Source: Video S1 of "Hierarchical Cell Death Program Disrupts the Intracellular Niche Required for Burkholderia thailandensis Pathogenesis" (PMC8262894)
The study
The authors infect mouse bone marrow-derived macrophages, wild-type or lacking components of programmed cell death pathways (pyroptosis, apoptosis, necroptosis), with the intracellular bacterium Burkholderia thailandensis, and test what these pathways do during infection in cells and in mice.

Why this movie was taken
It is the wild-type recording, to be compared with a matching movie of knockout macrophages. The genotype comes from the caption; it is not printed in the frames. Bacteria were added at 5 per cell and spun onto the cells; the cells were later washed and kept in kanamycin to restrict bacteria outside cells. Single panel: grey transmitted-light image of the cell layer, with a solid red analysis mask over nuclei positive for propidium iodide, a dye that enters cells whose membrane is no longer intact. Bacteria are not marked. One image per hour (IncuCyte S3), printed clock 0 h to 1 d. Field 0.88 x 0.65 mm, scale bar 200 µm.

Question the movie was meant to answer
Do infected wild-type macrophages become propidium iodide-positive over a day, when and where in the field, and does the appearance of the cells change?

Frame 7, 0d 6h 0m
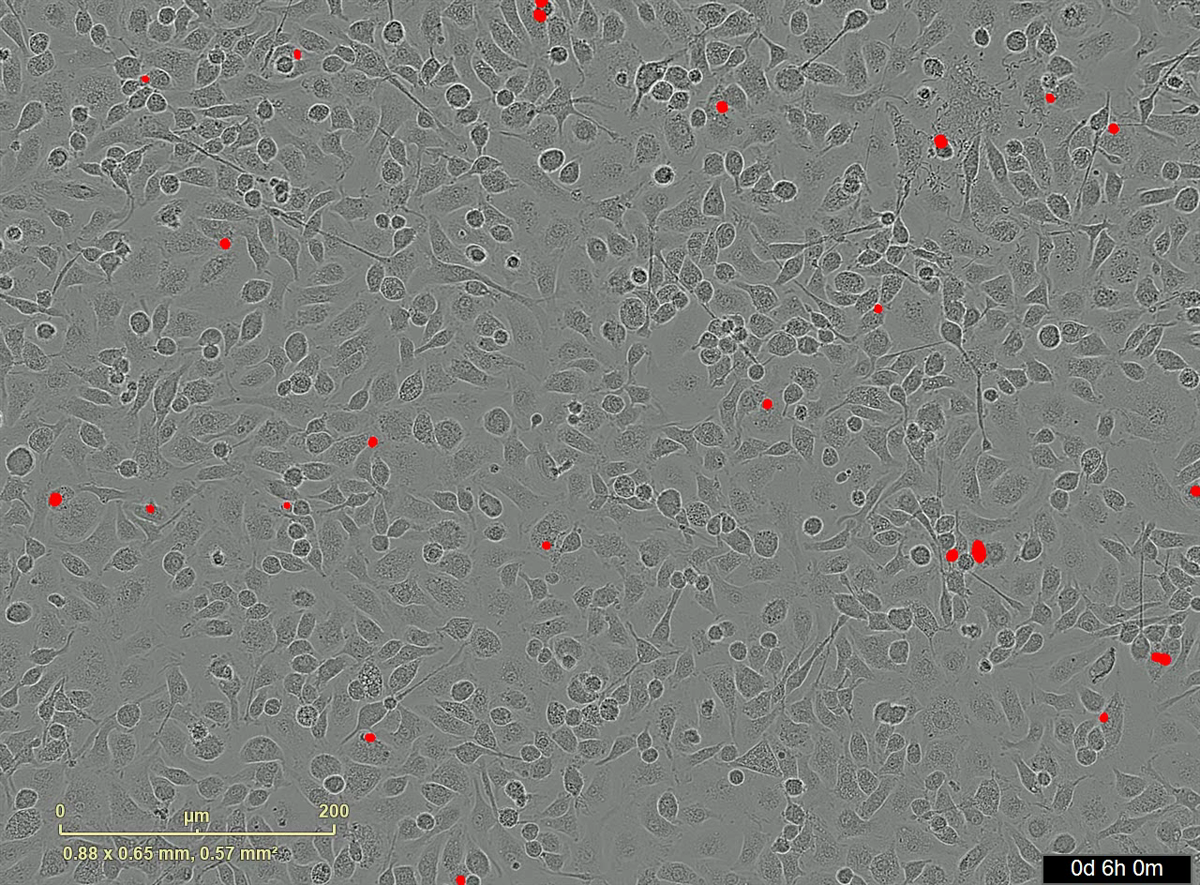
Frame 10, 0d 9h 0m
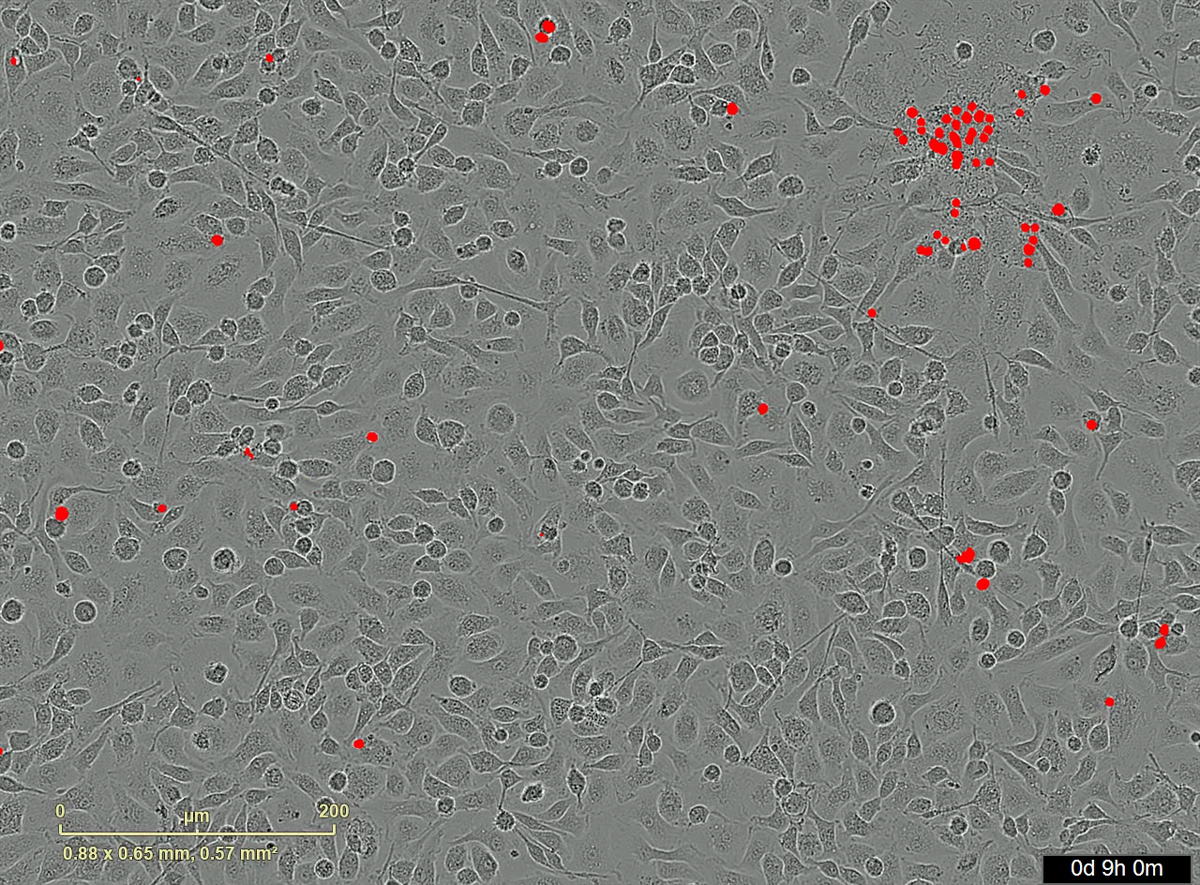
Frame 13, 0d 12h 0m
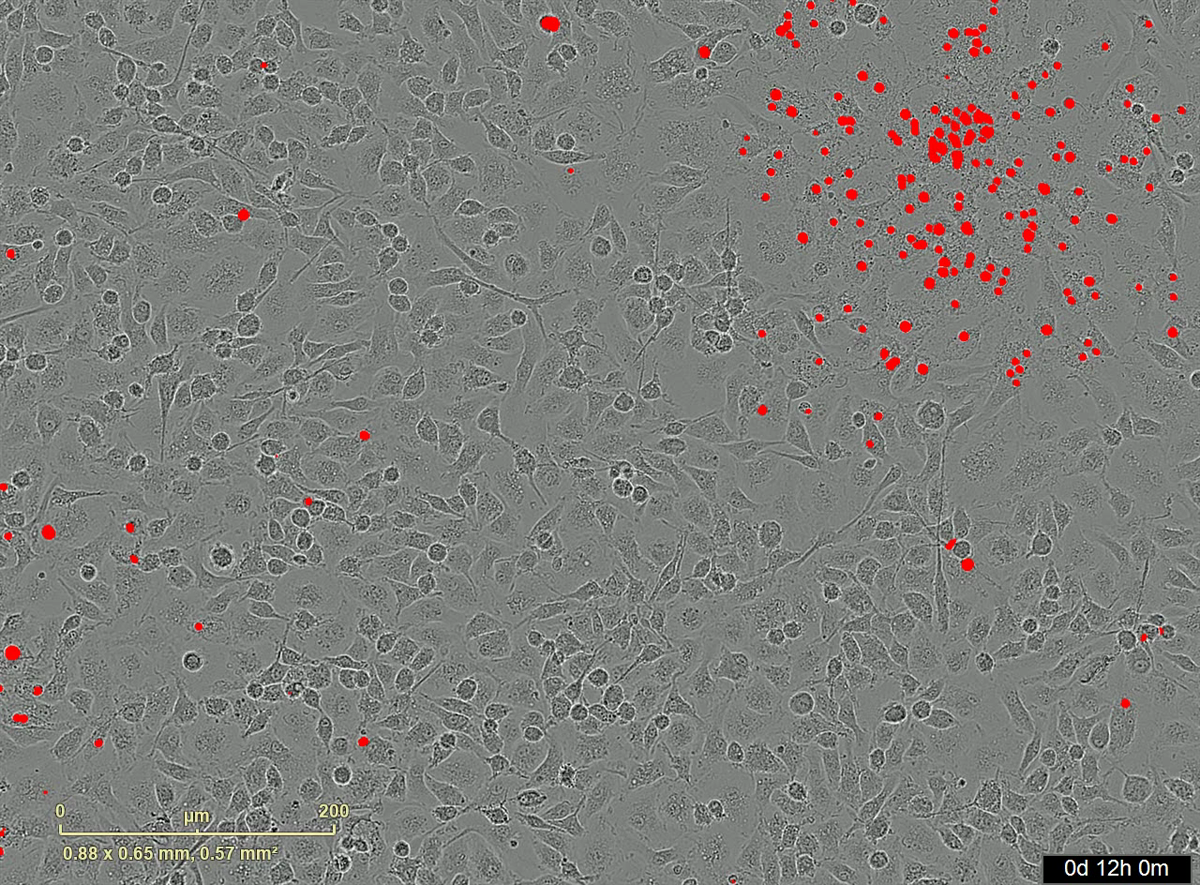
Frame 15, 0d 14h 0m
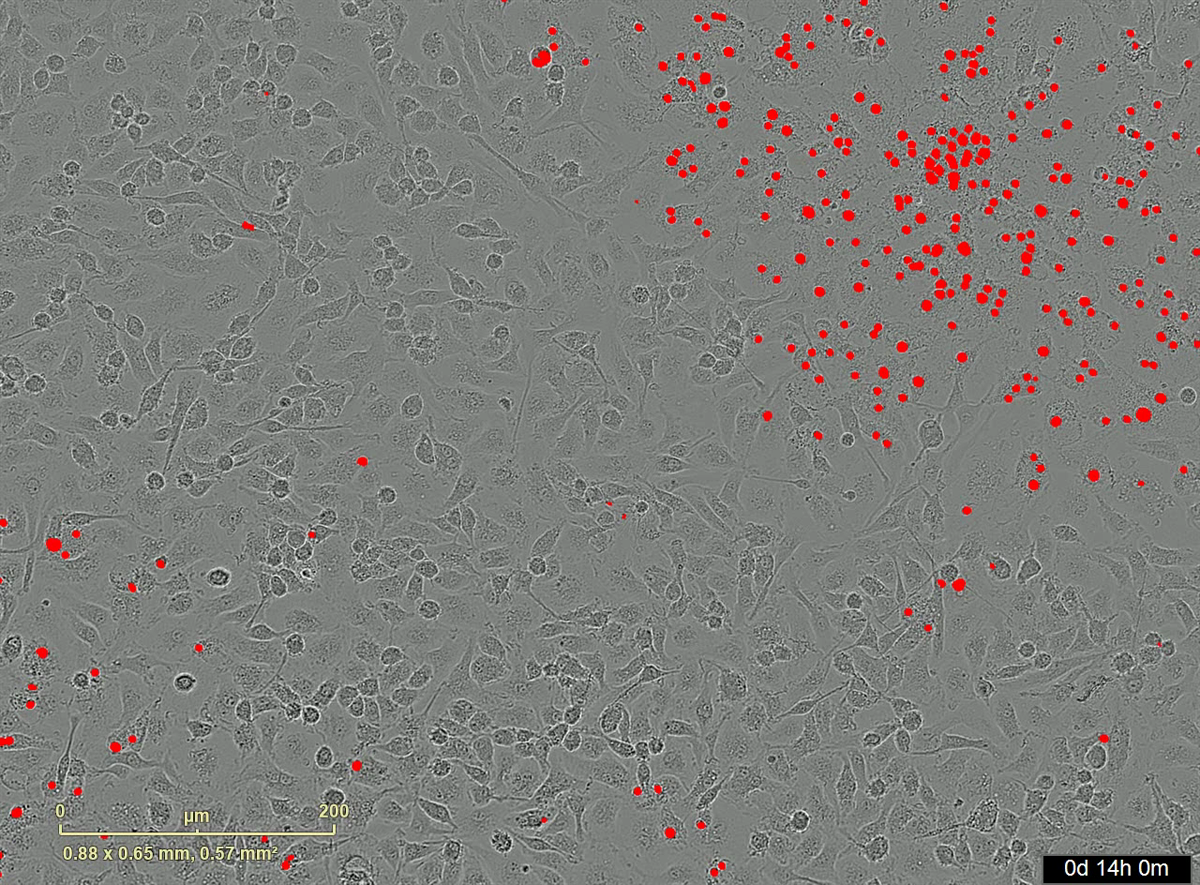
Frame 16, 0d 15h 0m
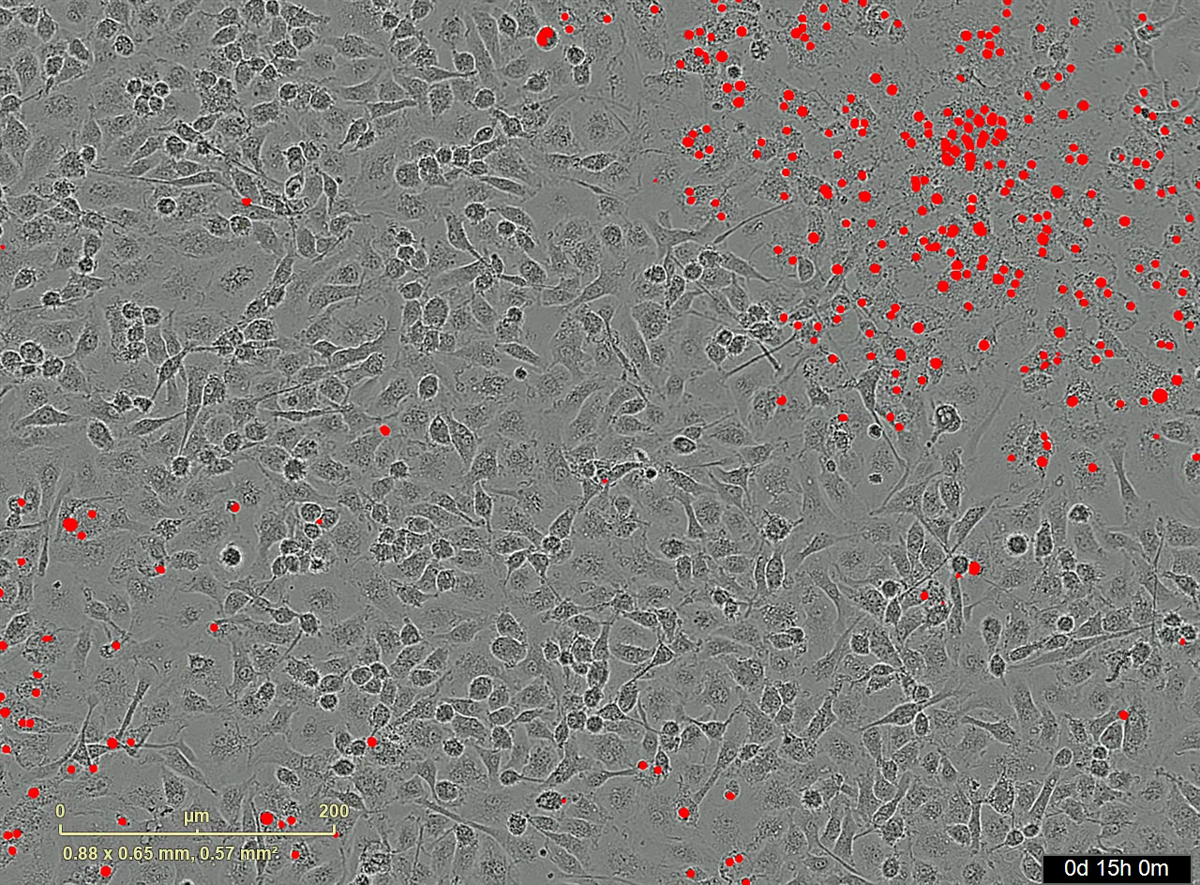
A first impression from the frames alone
Lysis crosses about one macrophage width per hour, far faster than the 7-8 h the first focus needed. Frames: the first group lysis comes at 7-8 h, then the edge of propidium iodide-positive nuclei moves roughly 25-40 µm per hour until 14 h, without obvious gradual slowing. Inference: successive full cycles of entry, replication and lysis, each as slow as the first, could not give this speed. Either bacteria had already spread several cells ahead while those cells were intact (many looked flat and granular before admitting dye), or neighbours became primed and lysed soon after cytosolic entry. A signal diffusing from a single burst would usually slow with distance, so a relayed, wave-like process is plausible.

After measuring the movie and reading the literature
Cell death ring probably trails spreading infection
In one layer of bacteria-infected macrophages, cell death spread outward from a single spot at about one cell width per hour and nearly stopped at 14 hours; it probably trailed bacteria and cell fusion that had already moved ahead, but the bacteria were not visible.

What could not be tested comes first: bacteria and membranes are unmarked, there is a single wild-type movie, and images are hourly. The cause is therefore inferred.

The observation holds, for one focus. Dye-positive nuclei appear as a packed group at 8 h and then progressively further out, with distance predicting onset hour in 255 nuclei (rho 0.82; 0.75 in 217 outside the core). The edge moves at 32 µm per hour (28-37), similarly in three sectors, with no detectable slowing until it nearly stops after 14 h. Hardly any nuclei are added at 9 h, so the start is stepwise.

The reader's contrast with a 7-8 h first cycle is weaker. That interval runs from inoculation to dye entry, and the core is already flat and granular at 6 h and a broad fused-looking sheet at 7 h without group dye. Moreover, a steady front has the same speed whatever the delay between arrival and lysis, provided spread comes before lysis.

Does spread come before lysis? In the knockout, a front of lost cell outlines travels out while dye objects stay at 28-47 per frame until 15 h, covering over 200 µm by 10 h in most sectors. So a front of comparable speed does not need the deleted death genes. In wild type the evidence is weaker. Margin sites have shifted in texture 2 h before dye as a group (197 sites; also 119 with no dye within 30 µm), but only 63 of 197 are individually outside the usual control range, and the 2 h lead is lost at 42 sites with no dye within 50 µm. The radial texture front is too noisy to settle the matter. Nuclei within about 15 µm tend to turn positive together (58 of 82 pairs at 8-12 µm), but not at 15-25 µm; this suits small fused groups, not broad coordination.

I therefore favour infection and fusion spreading ahead, with lysis trailing (about 70%). A relayed death or priming signal is possible (about 18%); a gradient among cells infected at the start, or diffusion from one burst, fits poorly.

The paper already gives the biology: fusion permits spread, cell death limits it, and deaths are focal and synchronized. Figure S4 shows fusion beside caspase-1/11 activation in wild type, and Figure 1 plots the rise and 14 h plateau as well averages. Earlier work by the group filmed the same kind of infection (PMC7082077). What is left is a speed and a radial order for a described process. Marked bacteria imaged every few minutes would decide whether neighbours are primed.

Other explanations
A. Relay of a death or priming signal into neighbours: about 18% as main cause. For: only about a third of sites show a clear change 2 h before dye; the halt is abrupt. Against: the knockout front advances without dye. Priming with bacterial spread also remains possible. Untested: needs marked bacteria or blocked signalling.
B. All cells infected at inoculation, timing gradient only: about 5%. Against: order follows distance (rho 0.82, n = 255) and most of the field stays negative. Untested directly.
C. Bacteria released by lysis: about 4%. 250 µg/ml kanamycin present, but its effect near a lysed cell was not tested.
D. Diffusion from one burst: about 2%. No curvature detected, though square-root forms are not firmly excluded.
E. Artefact: about 1%. Registered nuclei persist; frame 26 repeats frame 25 and was dropped. Some pairs under 8 µm may be split nuclei, so they are not used as evidence.

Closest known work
Nearest: PMC8262894 (source, opened): same movies and the mechanism of fusion-driven spread cut short by death. Left as new: only the radial order, the speed of about 32 µm/h, and the near-stop seen in space, for one focus.
PMC7082077 (opened in part): same lab, live imaging every 45 min of wild-type and GBP-deficient BMDMs with SYTOX Green; fusion, actin motility, death. Differs: text read counts nuclei per giant cell and gives no front. Its videos were not viewed.
PMC8406320 (keyword passages): HeLa time-lapse, caspase-4 pyroptosis restricts giant cells; no radial front in the passages read.
PMC8137918 (keyword passages): TNF-tuned death of infected and bystander cells limits viral spread; relevant to the relay rival, different pathogen.
PMC5626464 (abstract only): T6SS-5 fusion gives direct access to the next cell.

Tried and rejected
My first claim that neighbours lyse together (164 of 255 nearest neighbours in the same hour) was inflated by close pairs: with pairs under 8 µm removed it is 73 of 155, and for nearest neighbours 15-40 µm apart 12 of 52. By pair distance, excess over a shell-and-sector shuffle is present at 8-12 and 12-15 µm (58/82; 43/73, null 37-55%), absent at 15-25 µm (151/349, null 38-46%), marginal at 25-40 µm (283/767 = 37%, null 32-37%). So coordination is within about 15 µm only. A first claim that margin cells have a shorter lag than the core was dropped (see novel case). Wild-type texture-front radius rejected as too noisy. First texture map had wrong display limits. Knockout front after 11 h merges with other foci and, from 14 h, lacks an unchanged reference; not used. A claim that the knockout front is faster than the wild-type dye front is not made: its slope depends on threshold and sector. Literature searches for a propagation speed found none, which is not proof of absence.

